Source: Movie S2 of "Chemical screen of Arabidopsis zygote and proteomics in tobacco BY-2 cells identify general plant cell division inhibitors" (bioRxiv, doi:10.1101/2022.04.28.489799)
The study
The authors culture Arabidopsis thaliana ovules in vitro, each holding a fertilised egg (zygote), apply small molecules from libraries of compounds whose targets are known in animals, and study their effects on plant cells. Oryzalin is a known microtubule inhibitor used for comparison; DMSO is the solvent control.

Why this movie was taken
To follow microtubules in living zygotes under each treatment. Green is a microtubule marker expressed in the zygote (Columbia background; the exact construct is not given here). Four panels, left to right: DMSO, oryzalin, PD-180970, PP2, each showing a different zygote inside its ovule. Images are maximum intensity projections from two-photon excitation microscopy. The printed clock (h:min from the first frame) runs from 00:00 to 05:50 over 36 frames, which implies 10 min per frame, although the caption says 20 min. Scale bar 10 µm. There is no separate nuclear or membrane colour.

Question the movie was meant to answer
How are microtubules arranged in the zygote over time under each treatment, and do the treatments differ from the control or from one another?

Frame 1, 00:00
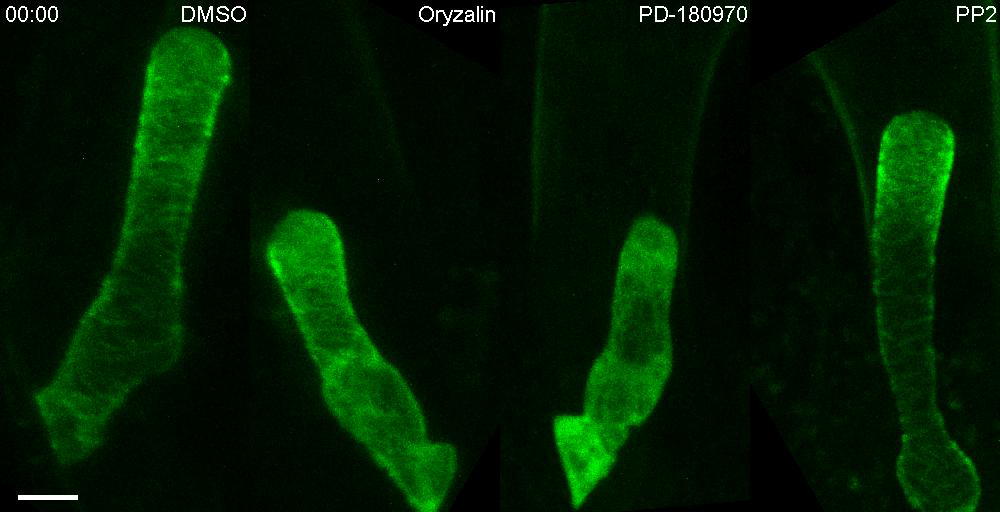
The Arabidopsis zygote is a polarised tube, anchored at the micropylar end of the embryo sac and growing at its free apical tip. In earlier work, cortical microtubules encircling the subapical region helped keep this growth narrow and directional. Before dividing, the zygote moves its nucleus apically, then microtubules build the preprophase band, spindle and phragmoplast that produce a small apical and a large basal cell. Oryzalin binds tubulin dimers and blocks polymerisation. PD-180970 and PP2 inhibit Src/Abl-type tyrosine kinases in animals, so the test is whether they act on plant microtubules.

All four zygotes are already elongated, and none shows a spindle or phragmoplast. The DMSO and PP2 zygotes hold cortical arrays, seen as fine, mostly transverse lines along the tube, with the PP2 signal strongest near the tip. The oryzalin zygote keeps some faint transverse lines in its narrow part, within a hazier cytoplasmic signal. The PD-180970 zygote shows almost no filaments: its marker is diffuse, as expected if much of the tubulin is unpolymerised, and outlines dark spaces that are probably vacuoles, perhaps also the nucleus.

PD-180970 may therefore already be acting, but time since drug addition is not given, and these zygotes could also differ in stage or marker level.

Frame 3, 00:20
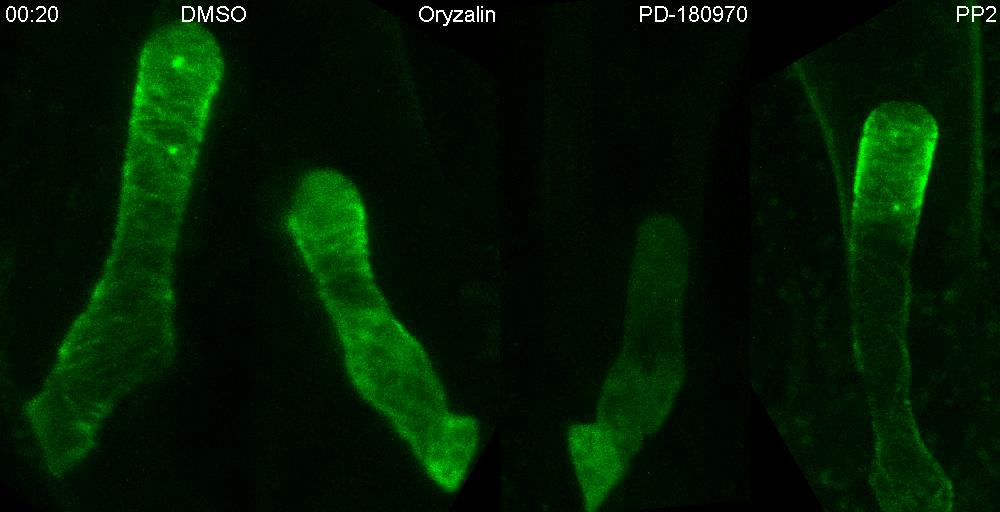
The DMSO and PP2 zygotes keep ordered cortical microtubules and now each gather marker into two compact foci spaced along the long axis in the apical part of the cell. One focus in each zygote was already visible at 00:10 and the pair is clear at 00:20. They may be microtubule foci at the two ends of the nucleus, an early step toward a bipolar spindle, but the nucleus is unlabelled and marker aggregates are possible. Transverse lines persist in both cells, and in PP2 the subapical array becomes more prominent, so PP2 has not stripped away the cortical microtubules.

The oryzalin zygote forms no such foci. Its marker stays hazy, with a few faint transverse lines, suggesting that depolymerisation is incomplete. The PD-180970 zygote remains diffuse and filament-free. Its dimming and partial recovery probably reflect imaging depth or excitation, since the ovule wall dims too, so they say little about tubulin levels.

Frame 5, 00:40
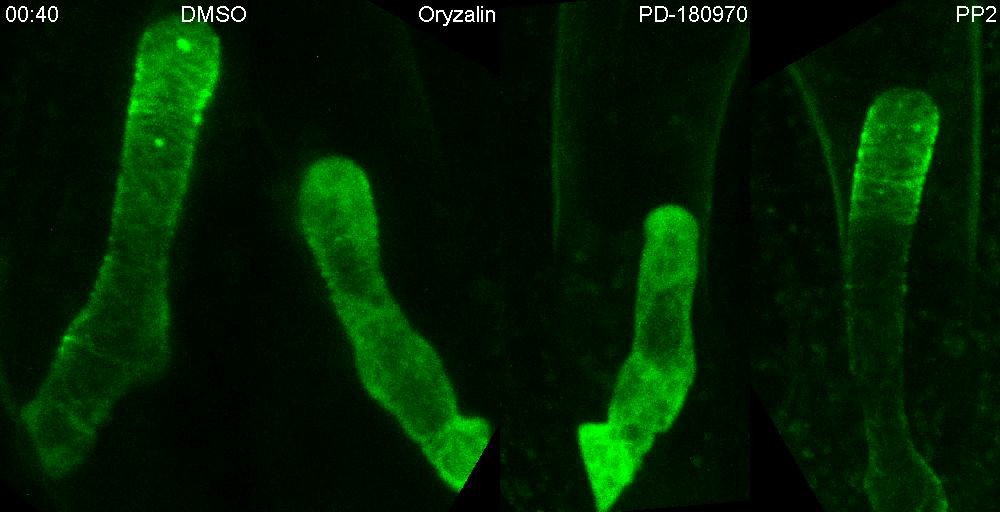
The oryzalin zygote is losing its remaining cortical microtubules: its transverse lines, still clear at 00:30, largely dissolve into haze by 00:40. Continued loss of polymer with no replacement would do this, since oryzalin-bound tubulin cannot assemble, though a change in focal depth could contribute. Its tip still advances about 2 µm over a still base, so growth continues as the array goes.

The PD-180970 zygote brightens again together with its ovule wall, supporting an imaging cause for the earlier dimming. Even with stronger signal it shows no filaments, only diffuse marker around dark, probably vacuolar spaces that change shape. Its cytoplasm is therefore still being rearranged.

The DMSO zygote keeps transverse microtubules, most densely below the tip, and both its foci, now about 17 µm apart along the axis. The PP2 zygote also keeps a strong subapical array, including a prominent transverse line, and its tip advances about 2 µm too. Its basal focus dims at 00:40, which may only reflect depth. Neither cell shows a spindle.

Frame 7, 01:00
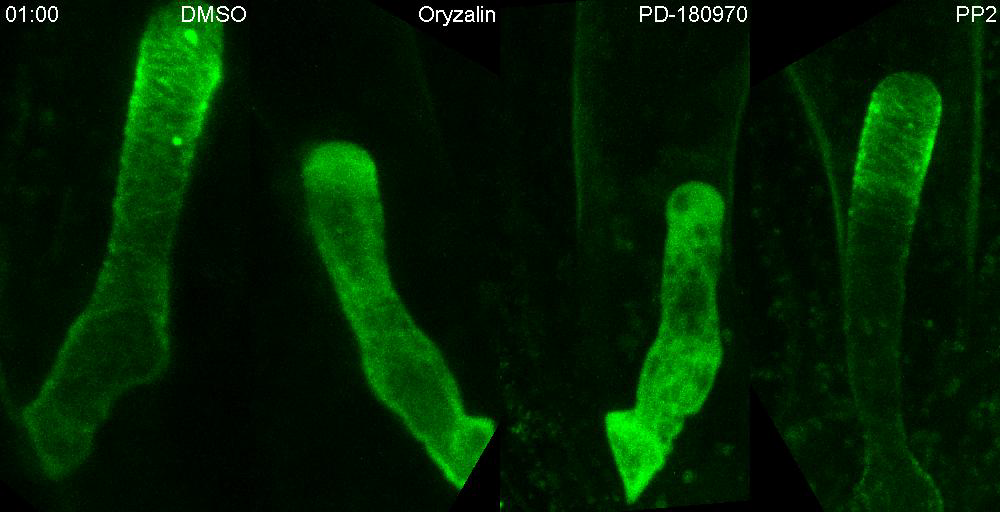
The PP2 zygote is now clearly elongating at its tip, which advances while its base stays in place. Its subapical cortical array moves up with the tip and keeps a sharp lower edge, suggesting that microtubules are gained apically and lost basally. DMSO and oryzalin tips also advance over nearly fixed bases, and the PD-180970 tip gains about 2 µm on its own base beyond the drift of the whole ovule. Tip extension therefore does not seem to need a visible cortical array, at least over this interval.

The DMSO zygote keeps dense transverse microtubules below its tip. Its basal focus shifts to the cell's flank by 00:50 and partly back by 01:00, yet the pair stays about 17 to 18 µm apart. Such steady spacing would fit foci held near the two ends of an elongated nucleus, which is about 12 µm long in a control zygote of the study's histone movie. Mobile aggregates remain possible.

The oryzalin zygote remains without clear filaments, its marker now brightest in an apical cap, probably dense cytoplasm above a vacuole. In the PD-180970 zygote, many small round dark spaces, probably vacuoles, now occupy the cytoplasm up to the tip. It still shows no filaments.

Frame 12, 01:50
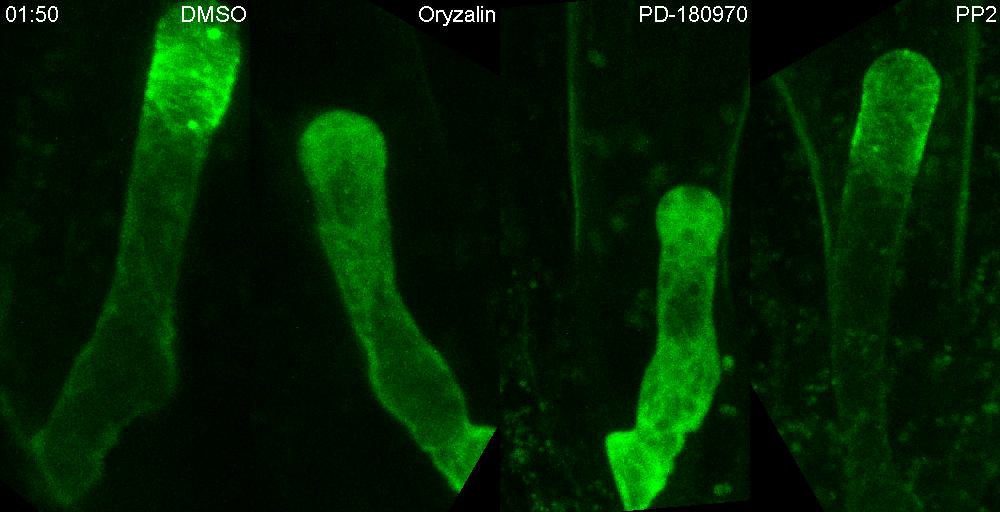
The DMSO zygote is concentrating its microtubules into a dense apical zone of transverse, partly oblique bundles. Below this zone, the tube loses most of its fine transverse lines by 01:50, probably through apical assembly and basal disassembly. The basal focus stays near the zone's lower edge as both move away from the anchored base. The pair therefore persists, but there is still no spindle or preprophase band.

The oryzalin zygote keeps extending and its tip swells, becoming wider than the neck behind it. Without transverse microtubules to guide cellulose deposition, turgor probably expands the tip wall more evenly. The PD-180970 tip also rounds and widens while its marker stays diffuse, which fits weakened cortical control. Its small apical vacuoles become less distinct, with larger dark spaces remaining behind the tip.

The PP2 zygote elongates and retains its subapical zone, but its tip widens slightly and its lines look more speckled by 01:50. A focal change could explain that loss of order, because its base fades too.

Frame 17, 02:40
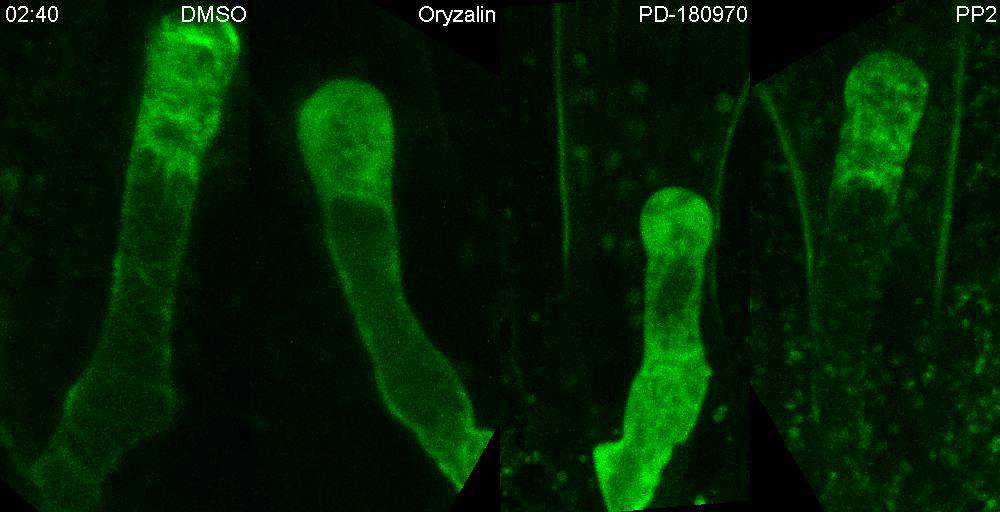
The DMSO and PP2 zygotes both enter and leave mitosis in this interval, but only DMSO is seen to build a phragmoplast. In DMSO, the cortical array gives way at 02:20 to an intense axial spindle about 14 µm long, filling the space that lay between the two foci at 02:00; those foci therefore probably marked the ends of the nucleus. By 02:30 a phragmoplast, which delivers cell-plate material, spans most of the tube crosswise. PP2 instead holds two bright axial masses at 02:30, joined by a narrower, dimmer waist, probably an anaphase spindle whose halves are separating.

By 02:40 both have dismantled these structures and regained cortical lines, with tubulin probably recycled. Dark spaces flanking the DMSO division plane are probably daughter nuclei. PP2 shows no crosswise array; a brief one could fall between frames, but in tobacco cells of the same study PP2 gives a similar waisted figure and blocks the phragmoplast. A control zygote in the study's histone movie takes about 50 min from chromosome alignment to cell plate, so a spindle lasting one frame fits the caption's 20-min interval better than the clock.

The oryzalin and PD-180970 zygotes form no visible mitotic array. Their tips swell further as vacuoles enlarge behind them. Oryzalin's sharp boundary across the neck is probably the tonoplast, since no phragmoplast preceded it. Arrest is not yet shown, as these cells may be at different stages.

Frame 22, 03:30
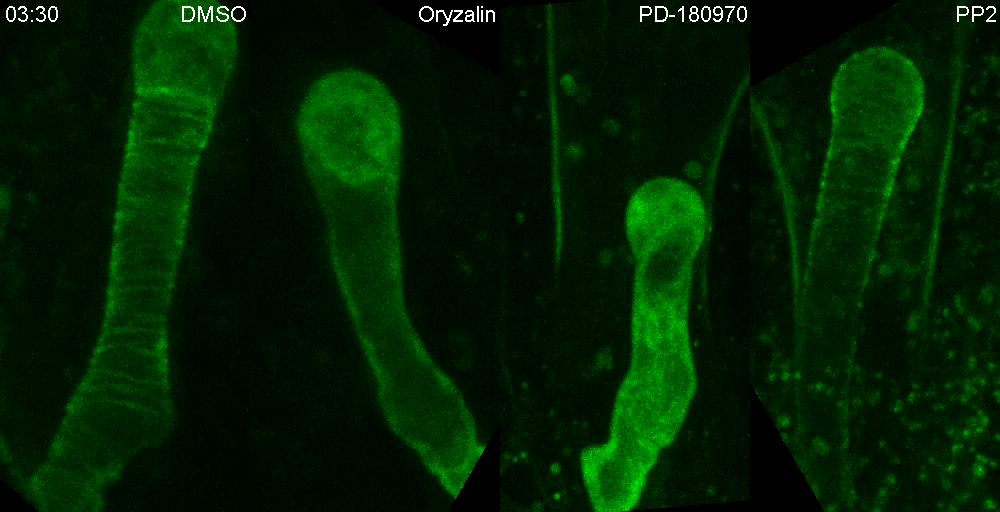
The DMSO zygote has completed cytokinesis, and its two daughters now build different microtubule arrays. From 02:50 a straight bright line crosses the cell about 15 µm below the tip and stays there, probably microtubules along the new cross-wall. The large basal daughter extends transverse cortical microtubules along its length from 02:50, densest by 03:30, probably reinforcing tubular growth by guiding cellulose deposition. The apical daughter rounds and has a more diffuse marker.

The PP2 cell leaves mitosis without any comparable line. At 02:50 a curved line outlines the lower side of a rounded space, probably a daughter nucleus, and it fades by 03:00 with no straight line replacing it. The cell still rounds apically and recovers fine, mostly transverse lines below, so these changes do not need a visible cross-wall. Separated chromosomes without cytokinesis are the likely outcome: a PP2 zygote in the study's histone and membrane movie separates its chromosomes, forms no cell plate, and its two nuclei then come together.

The oryzalin and PD-180970 cells still show no filaments or mitotic array. Oryzalin's cytoplasmic boundary bows basally, then tilts and reshapes, supporting a mobile tonoplast over a wall. PD-180970's large dark space, probably a vacuole, also changes shape beneath its widening tip. Since DMSO and PP2 tips widen too, swelling alone does not show microtubule loss.

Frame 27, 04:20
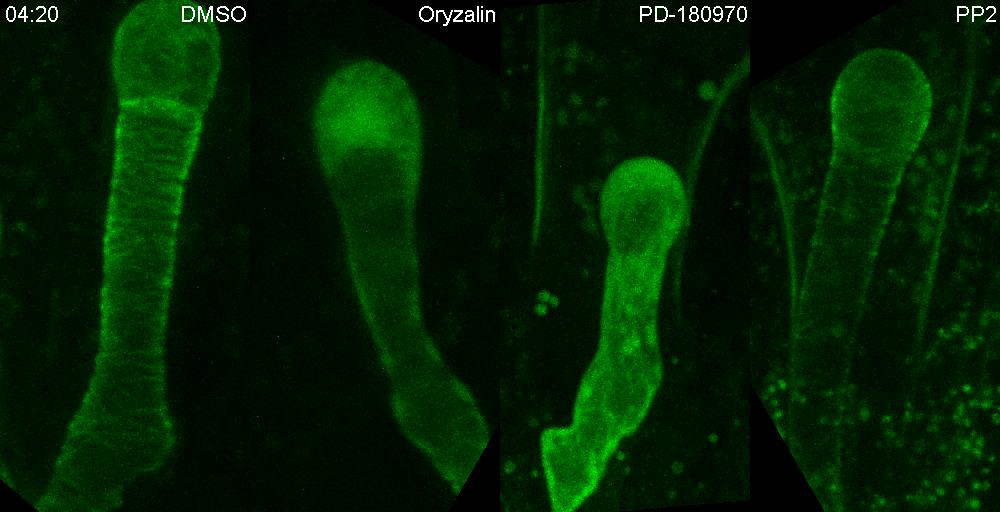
The DMSO basal daughter consolidates its cortical array: transverse microtubules become closely and evenly spaced along the upper tube by 04:20. This probably keeps cellulose deposition crosswise and expansion lengthwise. The line between the daughters persists, supporting a stable cross-wall, while the rounded apical daughter still has mostly diffuse marker. PP2 keeps fine transverse lines in its tube and a rounded head, but only a step from denser to thinner cytoplasm at the neck; no line holds a steady place there, so a cross-wall still seems to be missing.

The oryzalin cell outlines a round darker area in its apical cytoplasm until 04:10, probably the nucleus. At 04:20 that outline vanishes and the marker where it lay roughly doubles, becoming a bright, filament-free haze, while the cell's total signal hardly changes. The marker has therefore moved rather than brightened, as expected if the nuclear envelope broke down and let unpolymerised tubulin in; a small focal shift occurs too. No spindle forms. In earlier work, zygotes in oryzalin condensed their nucleus but failed to divide it completely [PMC10095797], so this is probably entry into mitosis without a spindle.

The PD-180970 cell also remains filament-free. Its vacuoles keep reshaping, and the dark space below the tip becomes less distinct. Small foci in the tube appear and fade without organising filaments, so they may be aggregates or dense cytoplasm.

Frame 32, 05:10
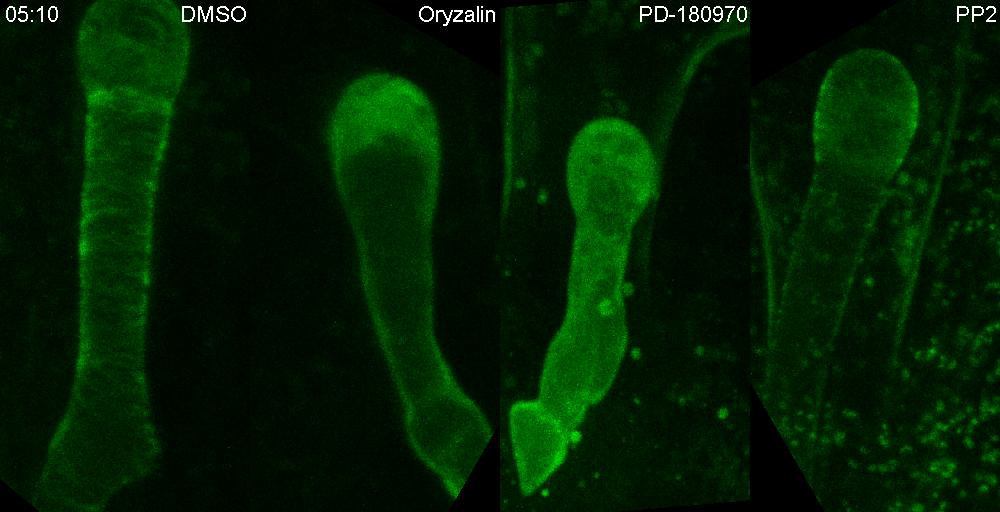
The oryzalin cell probably remains in a spindle-less mitosis. The filament-free haze persists through 04:50, and its lower boundary then arches further toward the tip; by 05:10 the cytoplasm forms an apical cap over a darker space, probably a vacuole pushing up beneath it. No dark nuclear outline returns, although the cell edge is again as sharp as before the haze, so loss of focus does not explain its absence. A long delay is expected if chromosomes never attach to a spindle: an oryzalin zygote in the study's histone movie keeps one condensed mass for roughly 100 min. Chromosomes are unlabelled here, so cytoplasmic rearrangement alone is not excluded.

The PD-180970 cell also builds no filaments or mitotic array. The lengthwise streaks in its tube, probably cytoplasmic strands between vacuoles, give way to smoother cytoplasm by 05:10. Bright foci appear at shifting positions; the last resembles round bodies outside the cell, so some may be overlapping material in the projection rather than tubulin aggregates.

The DMSO daughters keep their cross-wall line and basal transverse array, while faint curved lines in the apical cell suggest some cortical microtubules there. PP2 keeps a rounded head on a tube with faint cortical lines but gains no line between them. It builds no second mitotic array, and the DMSO daughters do not divide again.

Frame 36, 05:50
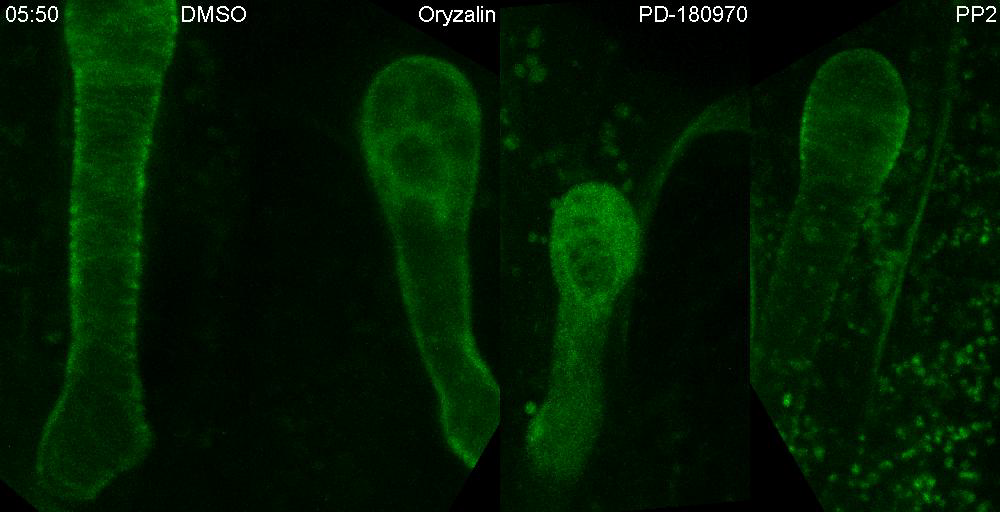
The oryzalin zygote probably leaves its failed mitosis with a single nucleus. It keeps an apical cap until 05:20, but by 05:30 a darker space, probably a vacuole, occupies the tip and marker surrounds a round dark area in the swollen head. By 05:50 strands separate this area from several other dark spaces, as expected for a nucleus suspended among vacuoles, although it could itself be a vacuole. It lies about 15 to 20 µm below the tip, deeper than the round area last outlined at 04:10 (about 11 µm). An oryzalin zygote in the study's histone movie does the same: its chromatin decondenses undivided and the nucleus moves basally. The transverse band above it at 05:30 to 05:40 is probably cytoplasm rather than a phragmoplast, as it is broad and no spindle preceded it.

The PD-180970 zygote likewise reveals rounded, strand-divided spaces in its head, probably vacuoles with perhaps the nucleus, though movement of the whole ovule may have changed focal depth. Neither cell shows filaments or divides during the movie.

The DMSO basal daughter retains transverse microtubules and appears to lengthen, as its cross-wall moves away from the base. PP2 keeps faint cortical lines and still shows no cross-wall line. PD-180970 thus resembles oryzalin, while PP2 resembles control in its cortical array and spindle but not in cytokinesis. One zygote per treatment cannot establish the mechanism.

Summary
The Arabidopsis zygote is an anchored tube that grows at its tip and then divides unequally, remodelling one tubulin pool for both tasks. At 00:00, DMSO and PP2 zygotes hold transverse cortical microtubules, which concentrate in a subapical zone that moves up with the tip through 01:50. The DMSO zygote replaces this array with a spindle at 02:20 and a phragmoplast at 02:30, and from 02:50 a lasting line marks its cross-wall. Its basal daughter builds dense transverse microtubules, probably keeping growth lengthwise, while the apical daughter rounds. PP2 forms a waisted, probably anaphase spindle at 02:30 and regains cortical lines by 02:40, but it shows no phragmoplast and no lasting cross-wall line.

The oryzalin zygote loses its last faint filaments over about 00:40 to 01:00, and the PD-180970 zygote shows almost none from the start. Both tubes still lengthen, oryzalin until about 04:00, and their tips swell. The oryzalin cell probably enters mitosis without a spindle: its nuclear outline gives way to a tubulin haze at 04:20, and a single round area reappears deeper in the cell at 05:30. PD-180970 forms no mitotic array either. If the caption's interval is correct, all durations double; the pace of division in the companion histone movie favours it.

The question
PD-180970 resembles oryzalin: diffuse marker, no ordered cortical array and no spindle or phragmoplast (00:40 to 05:50). PP2 resembles DMSO in its cortical arrays at 00:00 and 00:40 and in forming a spindle (02:20 in DMSO, 02:30 in PP2), but differs afterwards. DMSO has a crosswise phragmoplast at 02:30 and a cross-wall line from 02:50; PP2 has neither, although a brief phragmoplast could fall between frames. This agrees with the companion histone and membrane movie, where PP2 zygotes separate chromosomes without a cell plate. So PD-180970 probably acts on microtubule assembly generally, while PP2 probably spares cortical arrays and spindle and blocks cytokinesis. Limits remain: one zygote per treatment, unknown time since drug addition, and possibly different starting stages. The movie cannot show whether either compound acts on tubulin directly, on a kinase or on another target.

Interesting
1. The oryzalin and PD-180970 zygotes lengthen without visible cortical microtubules, by more than 10 µm each. Tip extension may rely on actin-guided secretion and turgor, with microtubules restricting width. Moderately sure; residual polymer could escape detection. Test: add latrunculin with oryzalin, and track tip length and width with a membrane marker.

2. DMSO and PP2 zygotes gather marker into two compact foci from 00:10 to 00:20, about two hours by the clock before division; the filament-free cells do not. In DMSO the pair stays about 15 to 18 µm apart, and the spindle then fills the space between its positions, so the foci probably sit at the ends of the elongated nucleus and may foreshadow the spindle poles. Moderate confidence in their position, low in their identity. Test: image with nuclear and gamma-tubulin markers, then add oryzalin once foci appear.

3. The DMSO daughters diverge soon after division: dense transverse microtubules basally, diffuse marker and rounding apically. The PP2 cell also rounds apically above transverse lines, without a visible cross-wall. Apical rounding and regional array order may therefore follow the zygote's existing polarity or shape rather than separation into two cells. Fairly sure of the pattern, unsure of the cause. Test: quantify array alignment in many PP2-treated zygotes with a membrane marker, and in polarity mutants such as *yda* or *wrky2*.

